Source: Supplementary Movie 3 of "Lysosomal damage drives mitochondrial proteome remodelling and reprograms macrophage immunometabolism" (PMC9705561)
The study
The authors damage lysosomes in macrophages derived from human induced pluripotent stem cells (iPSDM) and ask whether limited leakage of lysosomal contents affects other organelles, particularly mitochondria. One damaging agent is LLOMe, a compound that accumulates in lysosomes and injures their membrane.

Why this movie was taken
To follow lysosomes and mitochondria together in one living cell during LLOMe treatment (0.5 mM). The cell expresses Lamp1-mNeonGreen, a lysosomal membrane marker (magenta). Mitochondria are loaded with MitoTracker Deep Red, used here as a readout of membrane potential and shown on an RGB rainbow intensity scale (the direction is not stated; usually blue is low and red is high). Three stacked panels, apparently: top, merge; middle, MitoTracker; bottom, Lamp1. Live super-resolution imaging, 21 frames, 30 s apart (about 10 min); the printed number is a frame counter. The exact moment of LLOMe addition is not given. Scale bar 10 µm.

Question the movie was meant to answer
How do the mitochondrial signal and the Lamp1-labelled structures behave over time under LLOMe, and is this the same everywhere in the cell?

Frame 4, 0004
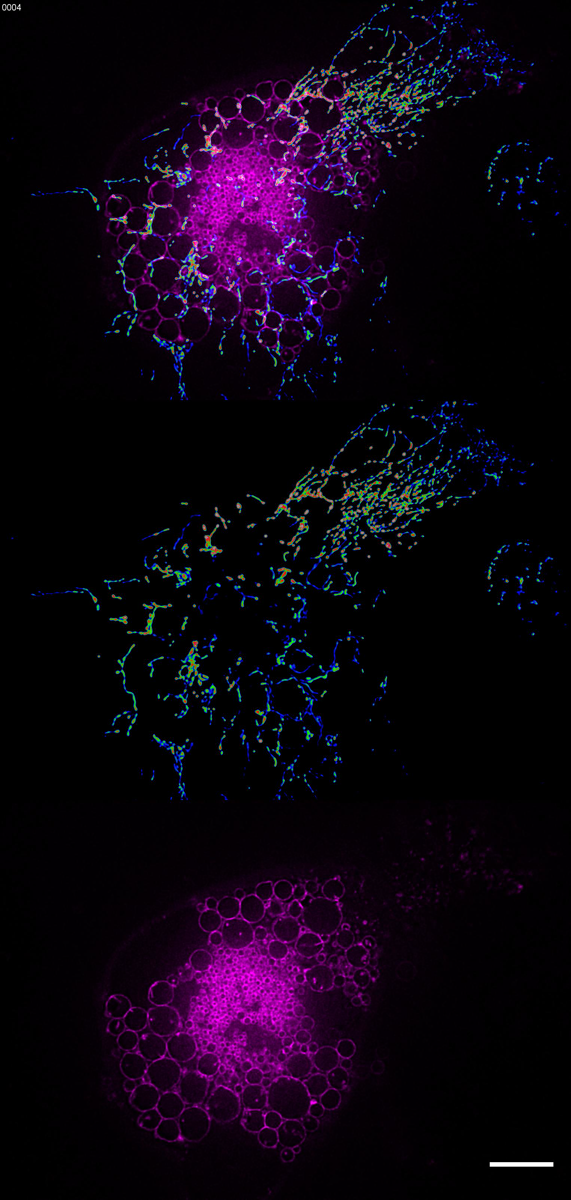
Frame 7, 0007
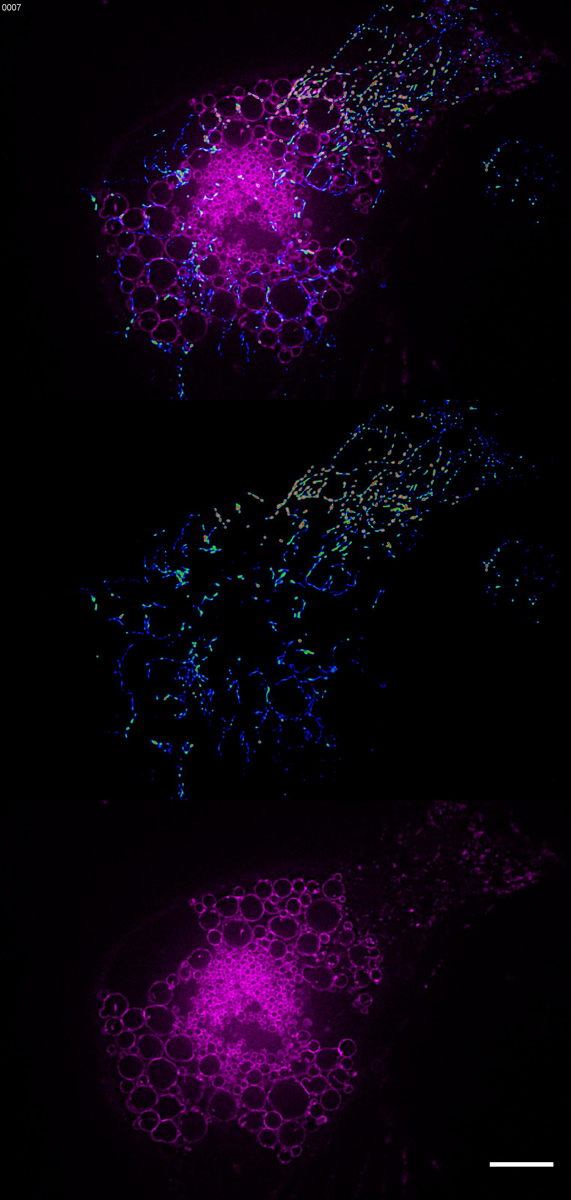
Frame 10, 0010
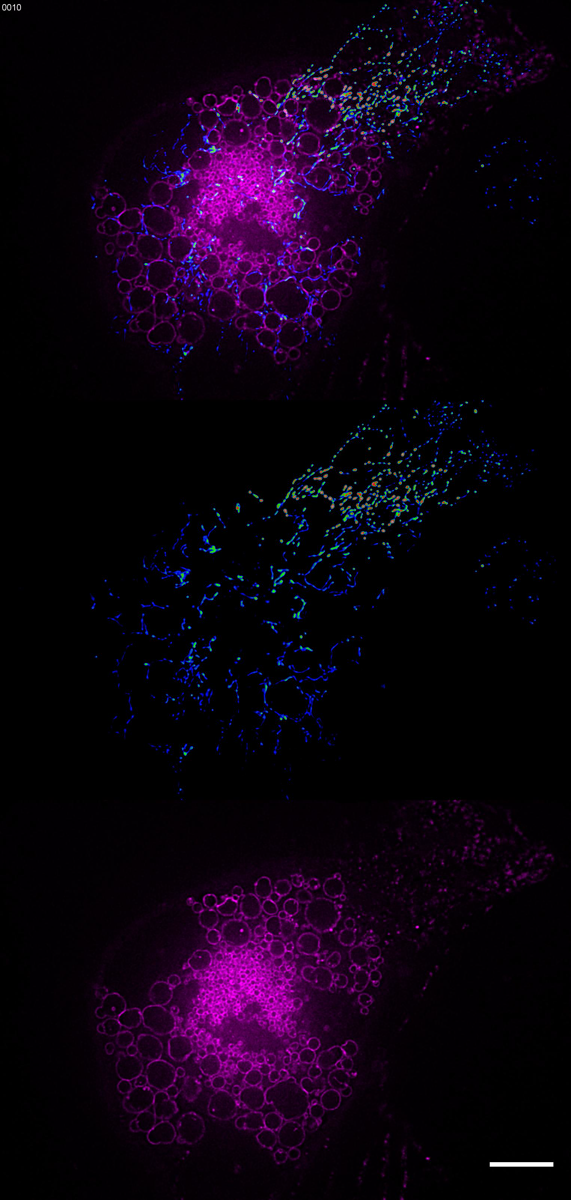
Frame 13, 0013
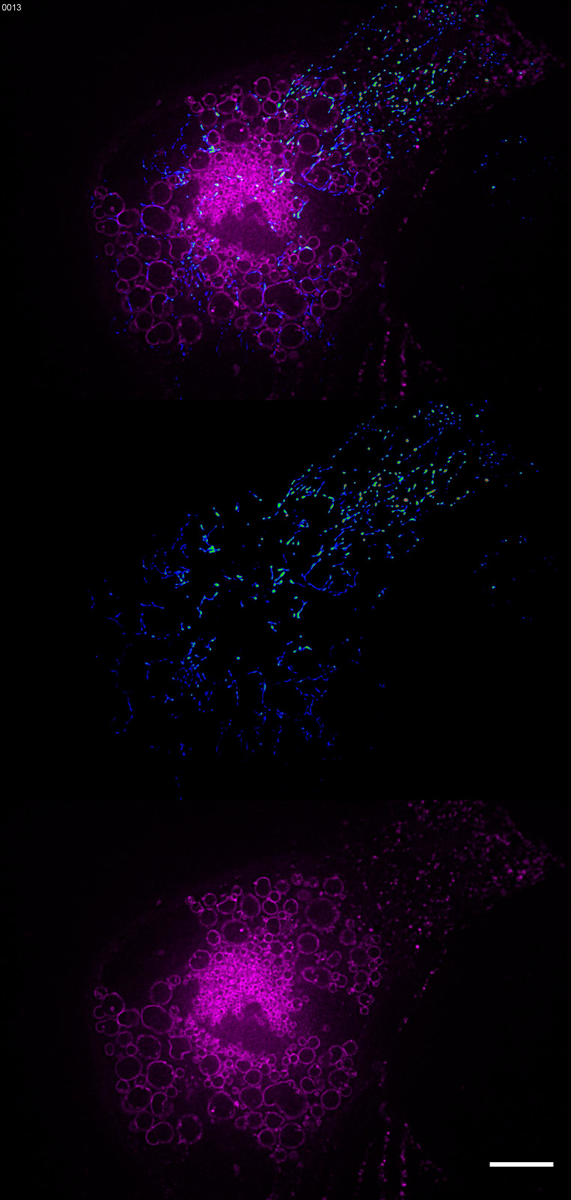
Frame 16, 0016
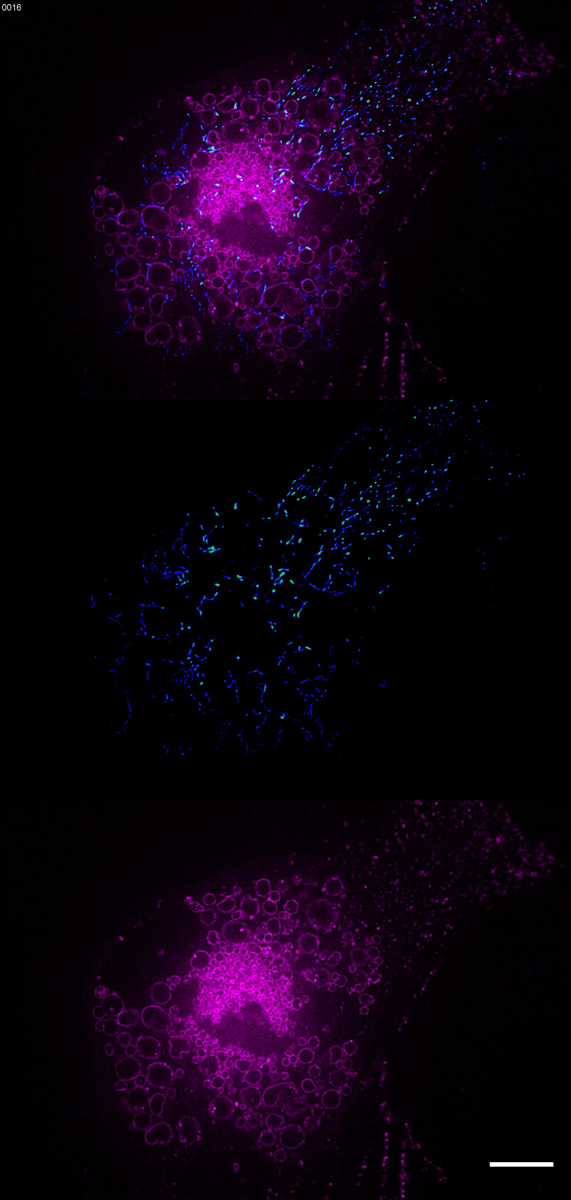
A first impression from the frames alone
Mitochondrial dye loss is regional and then reverses: the vacuole-rich body fades first, the extension fades later and further. Seen: from frame 4 the mitochondria among the lower vacuoles drop to low signal, while those at the extension base stay high until about frames 10-12. The extension then fades stepwise until its far end is almost empty by frames 19-21. Mitochondria beside the small-lysosome cluster end among the best retained. Known: MitoTracker Deep Red uptake depends on membrane potential, but the signal is also affected by bleaching and redistribution. Inference: the early phase fits local damage from leaking lysosomes, and the late phase fits a second, cell-wide or diffusing signal (calcium, proteases, energy stress). A purely distance-based rule fails because the ranking inverts.

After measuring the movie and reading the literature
Mitochondria fade at different rates by region
In the one macrophage filmed with injured lysosomes, mitochondrial dye faded first in most of the vacuole-filled body and later, then faster, in the thin extension; the first part is the paper's own result, and the late part rests on one cell with no untreated control and a shifting focal plane.

This rests on one cell. There is no untreated movie, no potential-independent marker and no z-stack, so cause cannot be tested here.

LLOMe injures lysosomes, and the authors used this cell to argue that mitochondria touching swollen lysosomes lose potential first. The first reader saw that order and then a reversal. I decoded the rainbow scale and followed regions and tiles.

The early stage is present, but less uniform than stated. Between frames 3 and 7 the brightest mitochondria fall from 0.91 to 0.47 in the lower body and 0.94 to 0.50 on the left, but only from 0.99 to 0.81 among the upper vacuoles, close to the extension base (0.98 to 0.84). So two of three vacuole-rich regions fade early. A small neighbour with little Lamp1 also fades early, though it is very focus-sensitive. Vacuole contact alone is therefore not established by this movie.

The late rates do flip. From frames 10-12 to 19-21 extension tiles keep 18%, body tiles 63%, cluster tiles 86%, and this survives matching on brightness. The final ranking does not clearly flip: extension over body is 0.83 (0.62-1.08), and only the tip ends lower. Area I and II cross somewhere between frames 14 and 19 depending on measure.

Focus is the main unresolved problem. The plane jumps at frame 3, dips at frames 8-9, and coverslip fibres brighten through the late fade. In area I spots do not widen while dimming, unlike a lateral blur, but that cannot exclude objects leaving an optical section. The tip, which carries the strongest claim, has the poorest structural persistence.

Movies 4 and 5 are crops of this cell, and movies 1 and 2 test something else, so there are no repeats.

The early order is the paper's own result: Fig. 4i-l plots area II (enlarged lysosomes) ahead of area I (extension). Fig. 4k also shows area I nearly empty at the end, but Fig. 4j has it above area II to its last point. Figure times appear to use every third movie frame, so minutes should not be quoted. Outward, soma-first depolarization is known in LPS-treated microglia.

What is left is a late loss in the extension and a spared cluster, in one cell. Slower damage by the extension's own small lysosomes, or focal drift, explain it at least as well as a second signal.

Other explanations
A. Same local damage, slower in the extension. For: the extension holds many Lamp1 puncta, so it is not lysosome-free; near the paper's model. Against: mitochondria by the dense small-lysosome cluster are best kept. About 35%, the leading mechanism.
B. Focal drift or cell retraction. For: plane jump, frame 8-9 jitter, fibres rising through the late fade; poor tip persistence; well-kept mitochondria lie in or near the thickest part. The right neighbour goes from 0.09 to 1.00 between frames 1 and 3, showing how far focus alone changes signal. Against: no spot widening in area I; Lamp1 puncta remain there, though their count fell from 175 (frame 5) to 93 (frame 6) before varying between 85 and 168. About 25% as main cause of the late ranking.
C. Bleaching or photodamage. For: no light-matched control. Against: rates differ several-fold at matched level; Supp. Fig. 6c shows dye still visible at 600 s without stated LLOMe (display scaling unknown). About 10% as main cause.
D. Display floor and saturation. Inflates late loss at the dim tip; does not give the matched-level result. About 5% alone.
E. Diffusing second signal (calcium, proteases, energy stress). No direct evidence in this movie. About 15%.
These overlap; the rest is undecided.

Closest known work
Nearest opened: PMC9705561 (source): same cell, same early order; does not plot or discuss the late rate reversal, the emptied tip or the kept cluster.
PMC11576292 (opened): LPS-treated microglia lose TMRE first in the soma, then branches, then endfeet over 30 min. Same body-then-process order; differs in stimulus, dye, time scale, and no lysosome map.
PMC3150422 (not opened; abstract): ROS-driven spread of depolarization between mitochondria; a possible mechanism only.
PMC7224388 (not opened; abstract): lysosomal proteases in cytosol at once after LLOMe.
Left as new: the opposite regional ranking of late rates and the kept cluster, in one cell.

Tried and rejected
Rejected: full final rank inversion of extension against body (a check range includes 1; p=0.26 and 0.78); uniform bleaching (matched tiles); movies 4 and 5 as replicates; frames 1-2 as a clean baseline. Not rejected: focal drift, especially at the tip. A test of whether the coverslip fibres were in frame 1 was inconclusive (correlation with frame 21 0.15), so drift and cell retraction cannot be separated. Early ratio did not depend on distance to the cluster over all tiles (rho -0.03 and 0.07), but within x<300 it fell with distance (-0.40). A first tile test failed on zero values and was rerun with a small offset. Correction to my first draft: the area I/II crossing is at frames 14-19 depending on measure, not 14-16.

